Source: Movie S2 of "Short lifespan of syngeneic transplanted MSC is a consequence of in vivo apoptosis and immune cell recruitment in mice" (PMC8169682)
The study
The authors transplant MSC from the bone marrow of non-obese diabetic (NOD) mice into mice of the same strain by several routes and follow the cells by in vivo imaging. They also test in culture how conditions the cells may meet in tissue affect them.

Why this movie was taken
It is part of a culture test of low oxygen with or without inflammatory cytokines. Here NOD mouse MSC are in hypoxia (2% O2) with TNFα and IFNγ (20 ng/ml each); a companion movie shows hypoxia without cytokines. Single panel: phase contrast (grey) overlaid with CellEvent Caspase-3/7 reagent (green), which reports caspase-3/7 activity, used as an apoptosis marker. By the methods, the reagent was added after 24 h of treatment and cells were imaged for the next 24 h, every 20 min. The file has 65 frames, about 21 h at that interval; the exact end time is unsure. No clock or scale bar is visible in the frames supplied.

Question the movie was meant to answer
Does caspase-3/7 activity or cell appearance change over time in MSC kept in hypoxia with these cytokines, and if so, when and in how many cells?

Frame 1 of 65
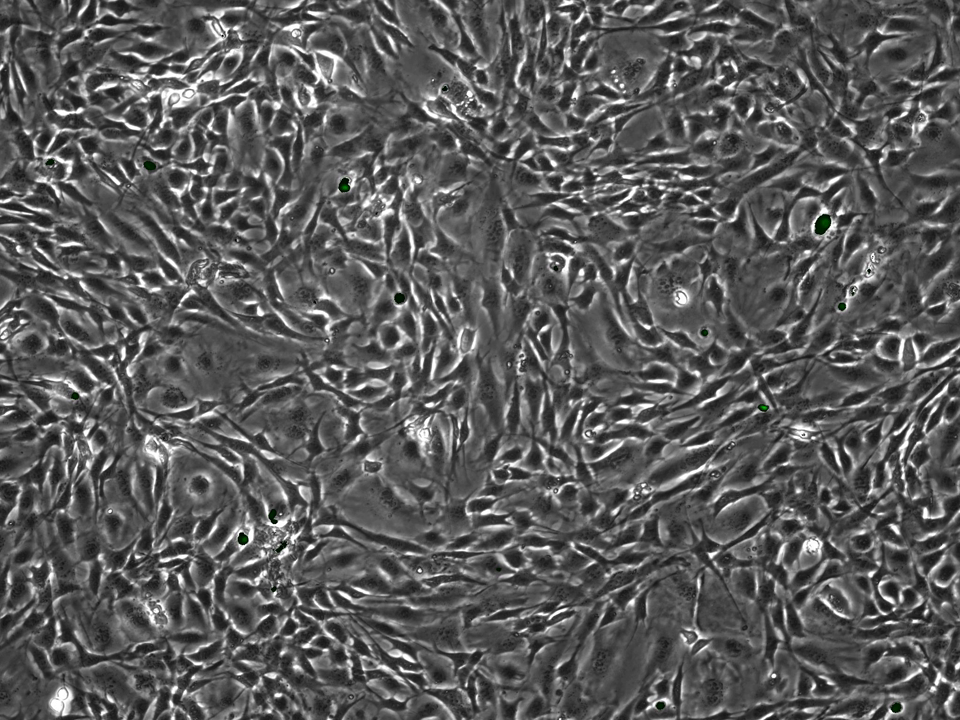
These mouse MSC form a nearly confluent, adherent stromal layer after about 24 h in 2% oxygen with TNFα and IFNγ. Most are slender, spindle-shaped cells packed in aligned streams. Between them sit broad, flattened cells with large nuclei and several nucleoli, a mixture common in marrow-derived cultures.

From other work, MSC tolerate low oxygen by stabilising HIF-1α and relying more on glycolysis. TNFα activates NF-κB survival signalling but can also engage caspase-8. IFNγ, through STAT1, can raise death receptors and caspases and, in mouse MSC together with TNFα, induce iNOS and nitric oxide. The experiment asks whether this combination tips the cells into apoptosis. The reagent reports it because active caspase-3/7 cuts a DEVD peptide from a dye, which can then bind DNA and fluoresce.

At this point executioner caspase activity is confined to about a dozen scattered, compact bodies among hundreds of cells. Their small, condensed form suggests cells or fragments already far into death, some lying beside clustered debris. The surrounding cells remain spread, attached and reporter-negative, so a day of treatment has not caused widespread apoptosis. The reagent was only recently added, however, so incomplete loading could hide weak early activity.

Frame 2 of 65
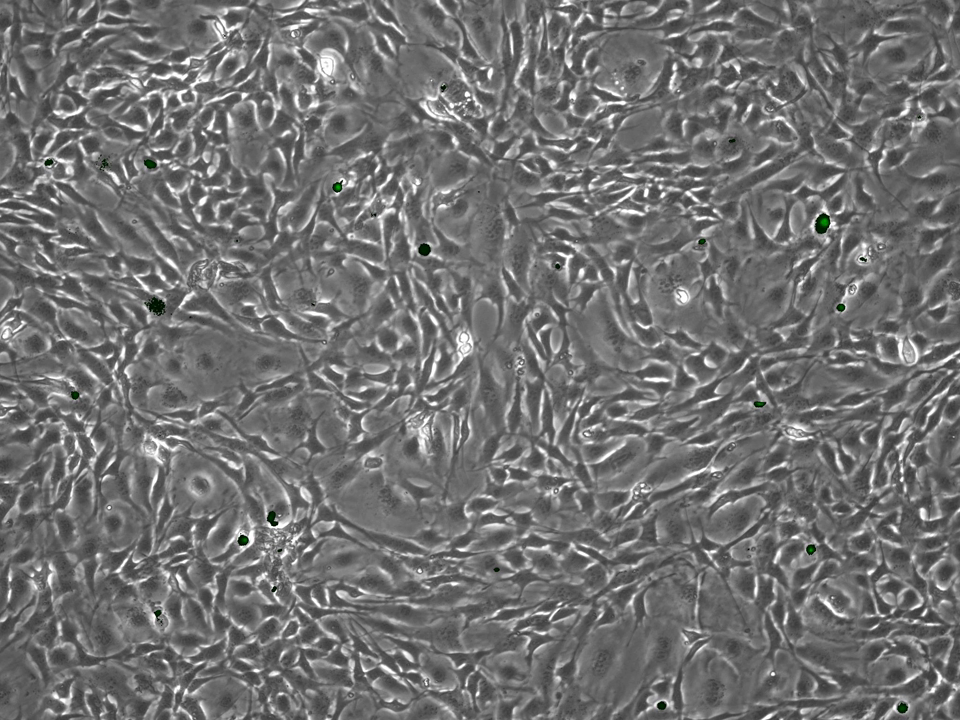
A few more MSC have begun to show caspase-3/7 activity over these 20 minutes, while the stromal layer stays intact. Reporter-positive bodies rise modestly, from about 13 to 16-20, though some of the loose ones have shifted, so not every new position is a new death. One weakly positive, round body now lies just left of centre with no spread cell of its own around it, probably a loose corpse that has drifted and settled.

In the left of the layer, a nucleus-sized, speckled patch of reporter appears over a cell that still looks spread, with a smaller, similar patch nearby. It could be early, weak activation, but the grains barely exceed background and the cell does not contract, so dye-rich particles or debris fit as well. Near the lower right, a rounded, refractile body that was reporter-negative is now compact and positive, suggesting shrinkage as executioner caspases act.

Not all rounding means death: one reporter-negative cell near the centre has become two-lobed, probably dividing, so some cells may still be cycling in hypoxia with cytokines.

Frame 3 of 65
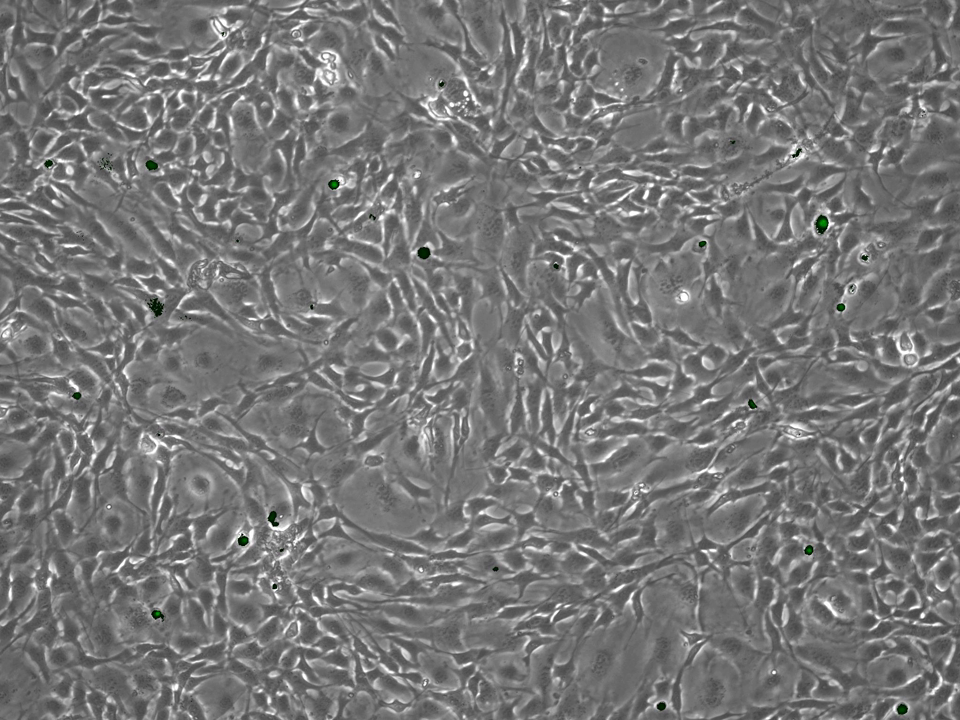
One slender MSC in the upper right appears to have broken down within this 20-minute interval. It was a smooth, elongated, reporter-negative cell, and now a beaded trail of small fragments follows the same line, with a small, irregular caspase-3/7-positive body toward one end. This fits apoptotic collapse, in which executioner caspases cut cytoskeletal proteins and activate ROCK1, so a long cell retracts and breaks into beads. The signal may have lagged the shape change because freed dye must accumulate on DNA.

The speckled patch on the left stays grainy and weak instead of drawing into a bright body, so it does not behave like a condensing nucleus. A weakly positive cell in the lower left, by contrast, is now compact and stronger.

The two-lobed central cell is no longer rounded and small spread cells lie there, which supports division. Two other refractile, reporter-negative cells have become lobed, either dividing or blebbing. Overall, positive bodies stay near 20 and the layer remains intact, so death is still sporadic.

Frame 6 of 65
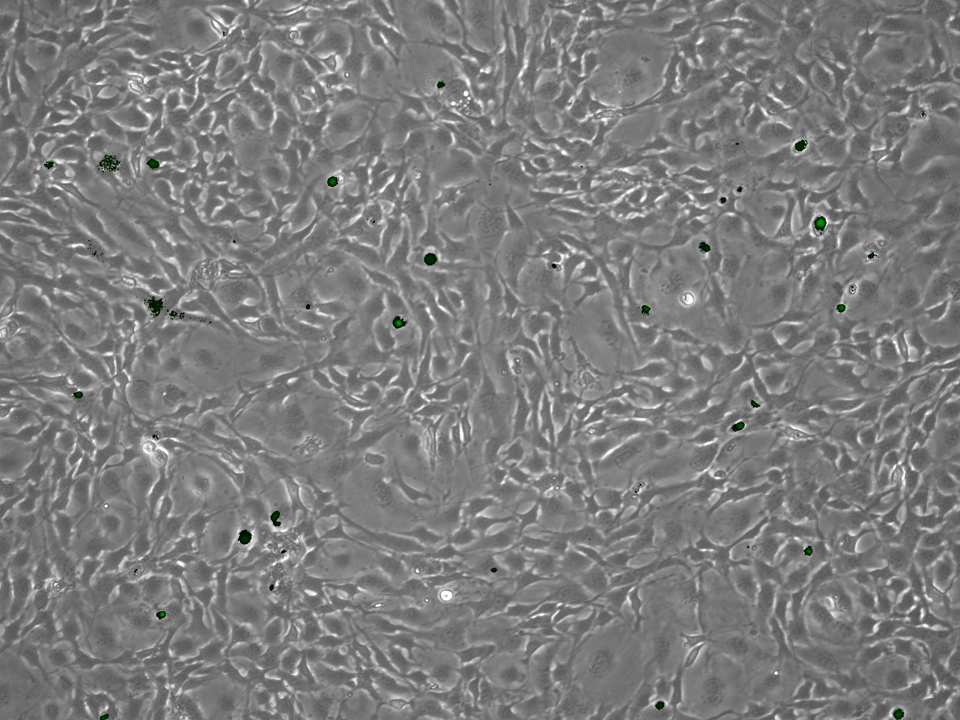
Apoptosis is spreading a little faster, and this hour shows its order in single cells. Just left of centre, a spread MSC becomes a mass of blebs without detectable reporter, then 20 minutes later is a compact, caspase-3/7-positive body. A lower-left cell likewise blebs before small positive specks appear. Contractile collapse thus precedes visible signal, probably because freed dye needs time to accumulate on DNA, so counting positives slightly underestimates death. Several other cells are blebbing and still negative.

Reporter-positive bodies rise from about 20 to 30, although fragments inflate this: the broken slender cell's region now holds several. Hundreds of cells remain spread.

The two lobed cells give way to flatter cells, favouring division, so death and proliferation probably coexist. A lower cell has contracted raggedly into a bright, negative ball, its fate open. The speckled patch on the left still has not condensed and now extends a beaded, weakly positive trail, which favours debris or dye-rich particles over an activating nucleus.

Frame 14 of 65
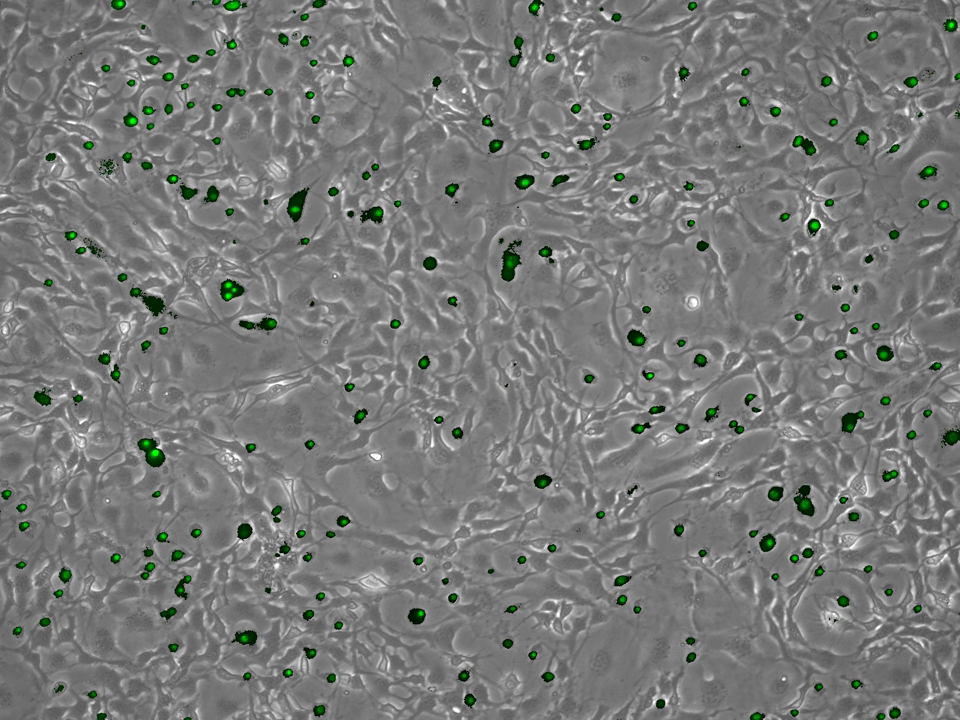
Apoptosis has changed from sporadic loss to a wave across the stromal layer. Over about 2 h 40 min, caspase-3/7-positive bodies rise from about 30 to about 230-245, slowly at first and then more than doubling in the last hour. Most are small and compact, as expected for condensed nuclei, and they are densest among the slender MSC, while most broad, flat cells stay reporter-negative. Some larger cells do die: one left of centre contains three bright bodies, fitting a fragmented or multiple nucleus.

The lower-left blebbing cell became two positive bodies within 20 minutes, and these brightened and persisted, so dead cells accumulate without visible clearance.

Dye loading or imaging stress explains this poorly: many new positives appear with collapse or condensation, and the companion culture in hypoxia without cytokines has fewer than 20 positive bodies at the same frame. The cytokines are therefore the likely cause, at least under hypoxia. Cells are probably crossing a shared threshold, perhaps as iNOS-derived nitric oxide accumulates or death-receptor signalling overcomes NF-κB protection, but the movie cannot identify the pathway. Many MSC remain attached, although the spindle streams look thinner.

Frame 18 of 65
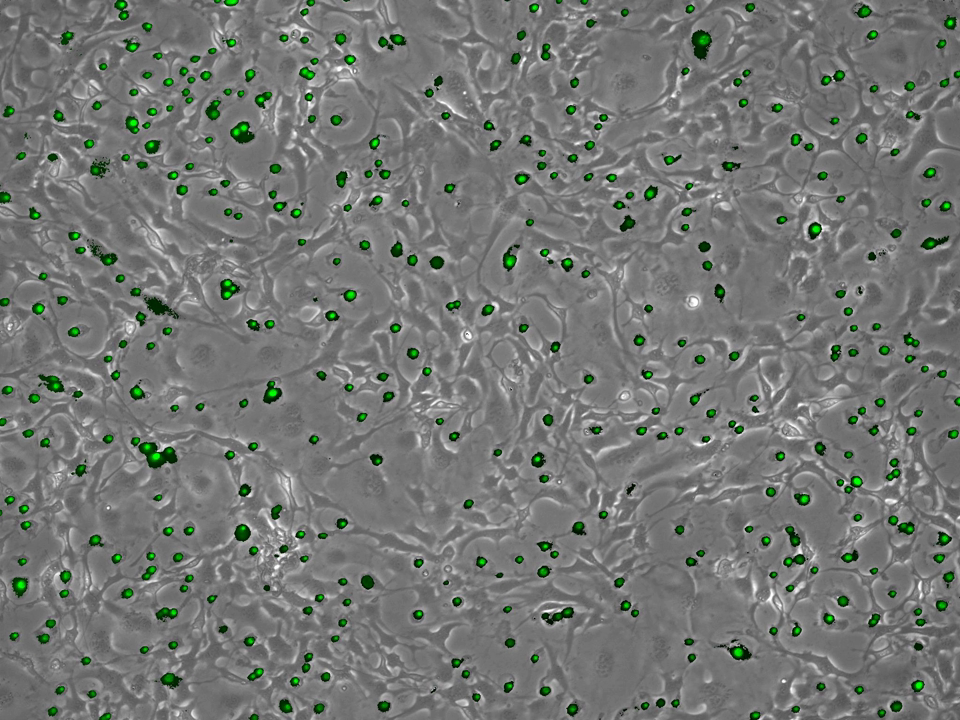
The apoptotic wave keeps advancing, and the MSC layer is now visibly losing cells. Over about 80 minutes, caspase-3/7-positive bodies rise from about 230-245 to about 400, roughly 125 per hour. The gains of the last 40 minutes are somewhat smaller than those just before, so the steepest phase is probably passing, although there is no plateau yet.

Many dying cells follow one course: the reporter first fills a broad, nucleus-sized area, then shrinks to a compact, often brighter dot within 20-40 minutes, fitting chromatin condensation. The delay from collapse to signal varies: a shrivelled cell at lower right turns positive within 20 minutes, whereas a refractile one near the lower centre stays negative for about an hour. That suggests caspase activation or dye release differs between cells, rather than the short lag I inferred earlier.

Many bodies sit in clear pockets crossed by thin strands, probably retraction fibres or neighbours' processes. Some smooth areas I read as broad, flat cells may therefore be vacated space. Others still show intact nuclei with nucleoli and no reporter, so a resistant population probably remains. The dead bodies persist, with little clearance.

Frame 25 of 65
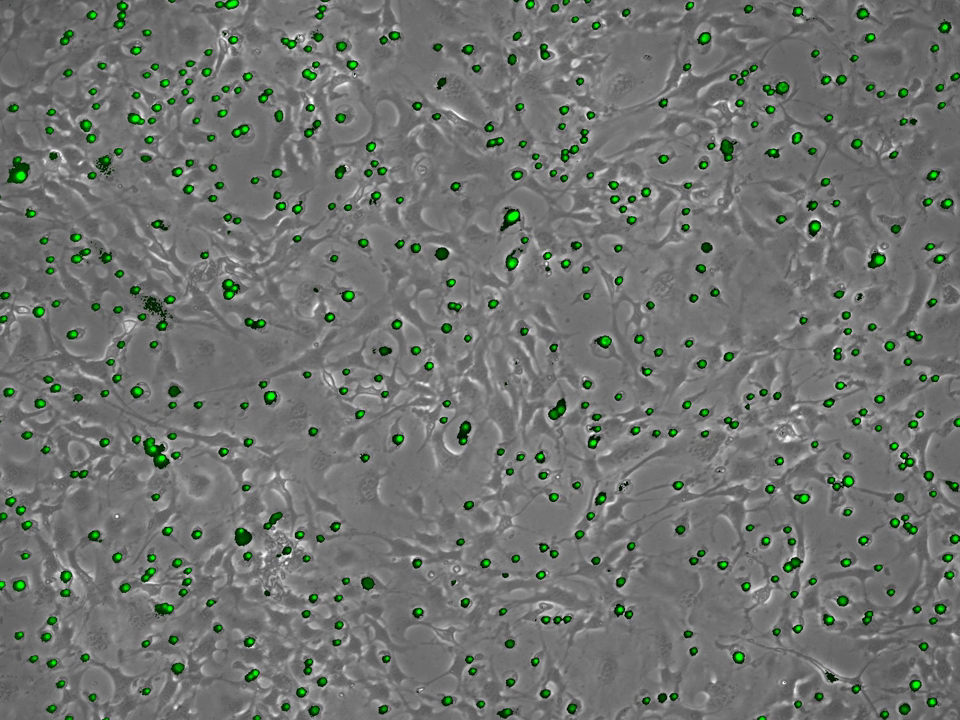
The apoptotic wave is slowing, probably because the most susceptible MSC have largely died. Over about 2 h 20 min, caspase-3/7-positive bodies rise from about 400 to about 500-530, roughly 40-50 per hour against about 125 before, and few new ones appear in the last 40 minutes. Fewer refractile, blebbing cells remain, so fewer cells are visibly entering collapse.

Individual deaths still follow the same course. Just above centre, one large cell fills with reporter, then contracts within 20-40 minutes to a bright, irregular body that persists. A rounded, refractile body right of centre, negative since the first frame, gains reporter specks more than six hours later, fills within another 40 minutes and then condenses. Rounding alone therefore does not mark the moment of caspase activation. A few weakly positive, round discs barely change. Two, left of centre and farther right, have been positive since the first hour, so they are probably old corpses rather than nuclei that have stalled on the way to condensation.

The spindle streams have thinned into low-contrast strands, some possibly remnants of dead cells. Broad cells with intact, multi-nucleolar nuclei remain reporter-negative, strengthening the case for a resistant or slower-responding population, though low reporter signal alone cannot prove viability.

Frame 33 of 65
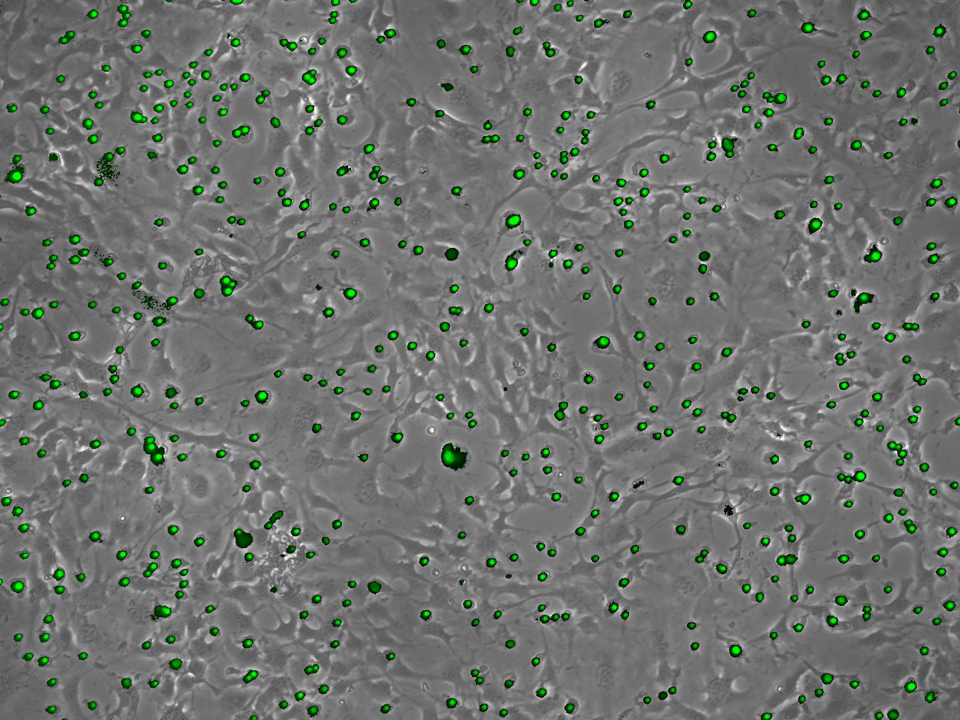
The wave has nearly reached a plateau: over about 2 h 40 min roughly 14 clearly separate new deaths appear, about 5 per hour, and caspase-3/7-positive bodies total about 515-550. This fits depletion of the most susceptible MSC rather than loss of the stimulus, though the movie cannot distinguish these.

Late deaths include both large and slender cells. Below centre, a broad, attached cell pulls in to a star shape, 20 minutes later is a refractile ball with satellite blebs and the first reporter, and after another 20 minutes is a broad, bright, irregular body. Large MSC may therefore be slower rather than fully resistant. At lower right, a long, thin cell with reporter specks fills with signal within 20 minutes, then condenses, its drawn-out strands left behind.

Two weakly positive discs, left of centre and farther right, are unchanged, as expected of corpses that predate the wave. Dead bodies persist without obvious clearance, while broad, reporter-negative cells remain spread with recognisable nuclei.

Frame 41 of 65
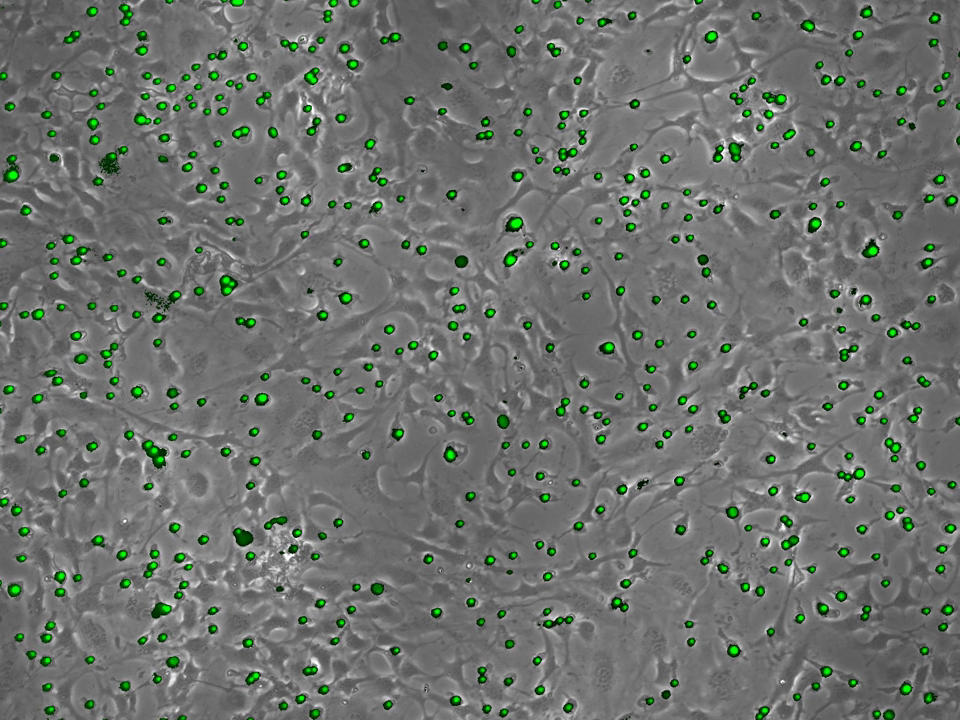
Apoptosis stays near its plateau over these 2 h 40 min, with only a few late MSC still activating executioner caspases. At least seven clearly separate new bodies appear, fewer than 3 per hour, and the total holds at about 520-555.

The large positive body below centre shrinks within 20 minutes to a bright oval inside a clear, rounded outline, then persists, completing the collapse of that large cell. The shrivelled, speckled cell at lower right fills with reporter within 20 minutes and then condenses, and a cell near the left edge follows a similar course later.

A nucleus-sized, weakly positive disc appears near the centre within an hour and stays broad for at least 100 minutes, shrinking only slightly while it brightens. Unlike the two older discs, which were already positive in the first hour, this cell activated during the movie. Caspase activation and full chromatin condensation can therefore separate, perhaps because this cell lacks ATP or activates caspases only weakly.

Many reporter-negative cells remain spread, with clear multi-nucleolar nuclei, and some between the dead bodies change shape. That suggests a living remainder, though not necessarily a healthy one. Dead bodies still show no obvious clearance.

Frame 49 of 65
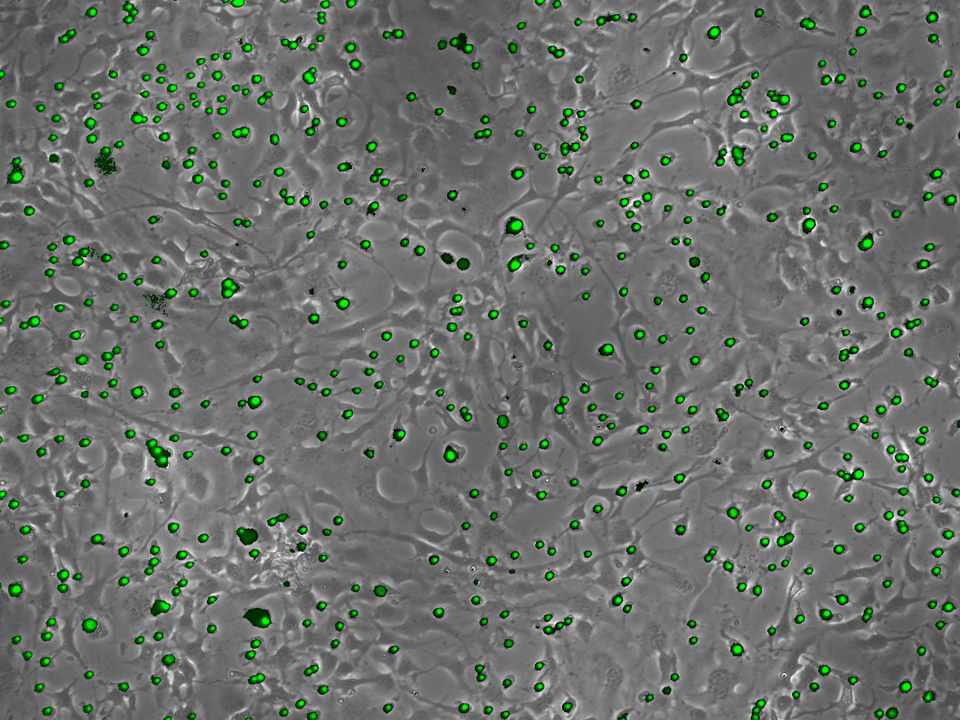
Most dying has already happened, but a slow trickle of larger or more resistant MSC keeps activating executioner caspases over these 2 h 40 min. At least six separate new caspase-3/7-positive bodies appear, against a total of about 525-565.

One in the lower left and one toward the right edge first fill broadly with reporter, then shrink to compact bodies within about 20-40 minutes. In the upper right, a large, irregular positive mass appears within 20 minutes among older corpses and draws into a cluster of compact bodies over the next hour, probably one big or multinucleate cell, or several together. Another near the top edge leaves a row of small positive fragments, fitting nuclear break-up. A particularly large, irregular body has just appeared in the lower left and has not yet condensed. Such broad bodies strengthen the view that some large MSC die late rather than resist entirely.

Beside the old weak disc left of centre, a spread cell retracts, opening a clear pocket, shows reporter specks and is filled 20 minutes later. The disc is a corpse from the first hour, so these are two separate cells. Many spread, reporter-negative cells still have recognisable nuclei, and dead bodies persist.

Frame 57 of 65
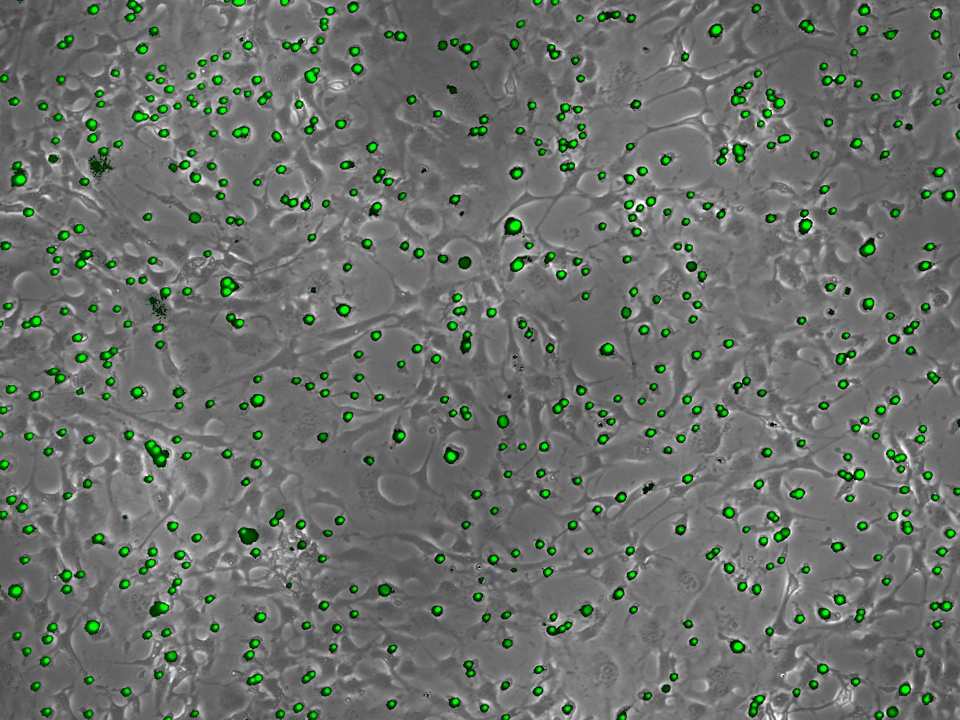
The slow trickle of apoptosis continues over these 2 h 40 min, with at least seven separate new deaths, fewer than 3 per hour, against a total of about 525-575 positive bodies.

The large lower-left body becomes speckled within 20 minutes and is compact within an hour, so it was a dying cell rather than a clump. A broad, irregular body below centre condenses similarly over an hour, while one near the centre breaks into small positive fragments. Close by, a wrinkled, negative cell turns positive 20 minutes later, again placing collapse before signal. On the left, reporter briefly fills a slender, spindle-like cell before rounding into a weak disc, so late death is not restricted to large MSC.

Beside the old disc left of centre, the newly activated cell condenses to a compact body while the disc stays as it was, which fits a fresh death next to a much older corpse. Many spread, reporter-negative cells retain recognisable nuclei, and corpses still show no obvious clearance.

